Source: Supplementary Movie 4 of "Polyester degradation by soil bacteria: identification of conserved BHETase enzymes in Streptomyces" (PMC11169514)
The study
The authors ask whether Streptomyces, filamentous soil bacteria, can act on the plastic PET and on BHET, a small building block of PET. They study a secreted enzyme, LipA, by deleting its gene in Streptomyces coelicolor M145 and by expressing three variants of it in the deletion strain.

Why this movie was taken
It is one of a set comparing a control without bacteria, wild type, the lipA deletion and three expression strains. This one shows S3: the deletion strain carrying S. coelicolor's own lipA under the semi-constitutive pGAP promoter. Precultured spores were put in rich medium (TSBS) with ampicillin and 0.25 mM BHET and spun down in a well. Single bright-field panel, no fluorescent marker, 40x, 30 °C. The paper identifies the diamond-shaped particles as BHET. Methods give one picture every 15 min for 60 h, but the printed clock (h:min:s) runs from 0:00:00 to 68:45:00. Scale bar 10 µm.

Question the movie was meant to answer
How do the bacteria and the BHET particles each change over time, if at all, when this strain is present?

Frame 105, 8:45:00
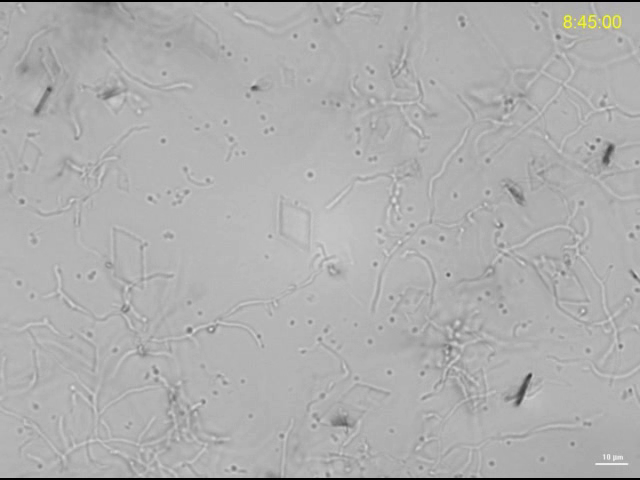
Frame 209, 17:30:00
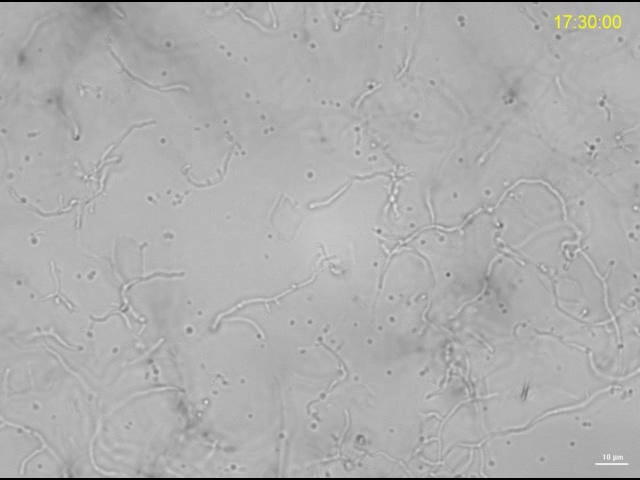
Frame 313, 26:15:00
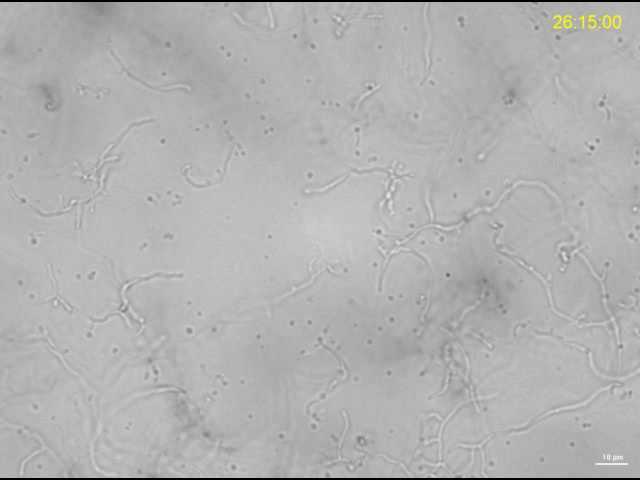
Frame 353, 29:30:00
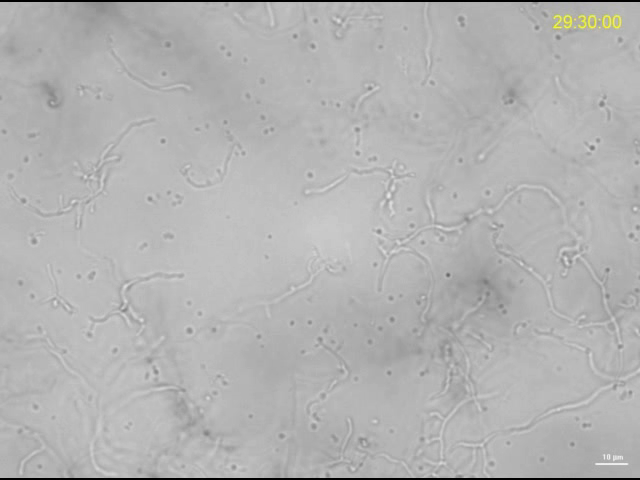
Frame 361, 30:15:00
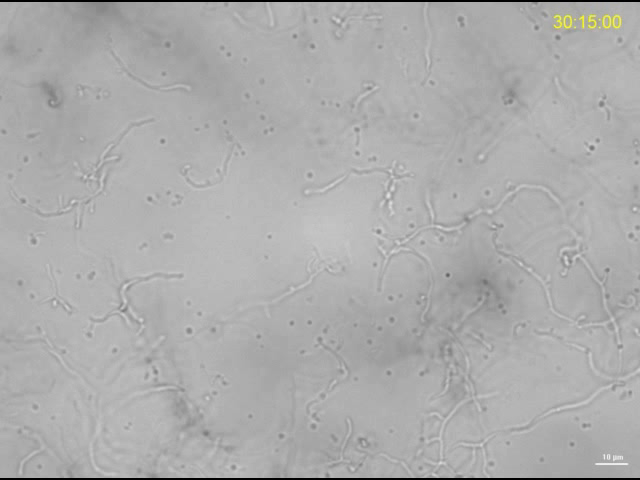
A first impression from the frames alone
Most BHET clearance happens after visible tip growth has stopped, and at plate edges no hypha touches. Seen: traceable tips slow from about 9:30 and most stand still by about 11:00. Plate loss is clearest from about 13:00, and the central plate is gone at 21:45. Its whole rim recedes although no traceable hypha crosses it, and neighbouring spores stay sharp. Inference: enzyme already secreted, or still secreted without growth, does the work at a distance. The lag of many hours needs explaining if pGAP drives lipA from the start: slow accumulation, a threshold, slow use of dissolved BHET before the solid redissolves, or enzyme released at growth arrest or by lysis. The no-bacteria movie argues against plain dissolution. The deletion movie also clears, later, so LipA is not the only possible agent.

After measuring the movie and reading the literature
BHET crystals vanish hours after nearby growth peaks
In this movie two measured BHET crystals lose most of their contrast hours after visible filament growth peaks, partly at edges no visible filament touches, but a strain lacking the enzyme gene shows a similar delay once its later growth is taken into account.

The tests that would decide the cause (cell-free medium on fresh plates, BHET and pH in the well, a dead LipA, Z-stacks, replicate fields) cannot be run from movies. What follows is timing only, from one field per strain.

Streptomyces grows by extending filaments and secretes enzymes into its surroundings. The first reader proposed that in S3 most BHET crystal loss comes after filaments stop, even at edges no filament touches. Part of this holds.

Crystal loss is real. In two S3 plates, 6 of 6 edges pass half loss after 12 h, 5 of them between 16.5 and 18.5 h, while 2 of 2 spore controls keep about 80-90% of their contrast. The central plate fades within an almost unchanged outline, then recedes from about 17 h. Plates without bacteria do not change in 5 of 5 boxes.

Contact is not required in focus: 3 of 3 edges without a visible hypha vanish, and two of them are the earliest of all six. But the third is slightly later than the neighbouring edge whose corner a tip touched, both plates are touched somewhere, and unseen mycelium lies out of focus. A diffusing agent is favoured, not proven.

'Growth has stopped' is too strong. The change signal peaks near 8 h, and two tips beside the plates stop near 10-10.5 h. Yet 3 of 5 tip windows fill only at 12-13 h, change remains substantial to 15 h, and haze keeps rising. The safe statement is that most loss follows the peak of visible growth by hours.

The same order appears in S5, S7 and the deletion (9 of 9 boxes kept for analysis), but not clearly in wild type. The deletion clears later, at 23-26 h, but also grows later, peaking near 14.5 h. From growth peak to half loss takes 8.6-11.1 h in the deletion, 5-10.5 h in S3, about 6 h in S5 and 8-15.6 h in S7. So these movies alone do not show that LipA sets the clearance time; equally, they do not exclude a modest effect, since S5 is faster. Bulk chemistry does show LipA acting by 48-72 h.

The paper reports the clearance times, and Fig. 5 shows this very plate, but it does not align loss with growth, and it says all strains start near 10 h, which the movies do not fit. It already infers another enzyme in the deletion. The nearest paper opened shows a Streptomyces-secreted cellulase rising about fivefold in TSB from the end of exponential to early stationary phase. What remains new is small: the alignment to growth and the edge comparison.

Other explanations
1. Other growth-linked agents (another esterase, uptake, medium change) rather than LipA set the rate: about 45%. 4 of 4 deletion boxes clear. Not testable further without chemistry; LipA may still contribute.
2. Release at growth arrest or by lysis: about 15%. Some hyphae near the central plate fade after 21.5 h, but that follows plate loss and may be defocus.
3. Contact or hidden overlying hyphae: about 15%. For: haze shows mycelium out of focus, both plates are touched somewhere, and the central plate's free left edge was not earlier than its corner-touched right edge. Against: central lower and left-plate top, both free, are the two earliest of six edges.
4. Plain dissolution, focus or drift: under 3%. Against: 5 of 5 no-bacteria boxes and 2 of 2 spore controls.
5. Dissolved BHET buffering the solid, giving a lag at steady enzyme supply: compatible with the best explanation; BHET solubility in TSBS was not found.

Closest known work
Nearest: PMC5741968 (opened, passages), Streptomyces lividans secreting a heterologous cellulase. Secretion is anti-correlated with biomass increase, and in TSB enzyme rises from 1.1 mg/L at the end of exponential phase (17 h) to 5.4 mg/L in early stationary phase (35 h). Same: secreted enzyme accumulating after growth slows. Differs: bulk culture, other enzyme and promoter, no crystals.
PMC11169514 (source, opened): same movies and clearance times; no growth alignment or edge comparison.
PMC10020217 (opened, passages): single Trichoderma hyphae; cellulase signal broadly falls when elongation falls, though not always. Differs: a fungus, and partly the opposite trend.
PMC8982334 and PMC11378152 (opened by keyword): no usable BHET solubility. Other hits seen as openings only.
LEFT AS NEW: only the alignment of crystal loss to growth across these movies, and the edge comparison on two plates.

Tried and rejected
Raw ROI variance for S3 plates was confounded by hyphae entering the boxes; I used edge profiles with spore controls. In S5, 3 of 5 boxes and in S7, 2 of 5 were also dropped from the floor-corrected analysis, because of hyphae or because the contrast did not fall cleanly before the S7 illumination jump; 1 of 5 deletion boxes was dropped because it still read 0.65 at 30 h. This selection favours plates that clear cleanly. The persistent-pixel histogram is biased to late times and was not used. Tip-window fill times are noisy. The pixel-change signal also counts moving plates and plate loss, so its late part is an upper bound on growth. Illumination jumps near 26 h in S7 and 61 h in S3 were kept out. Searches for work linking growth arrest to secretion or BHET crystals found no closer match.

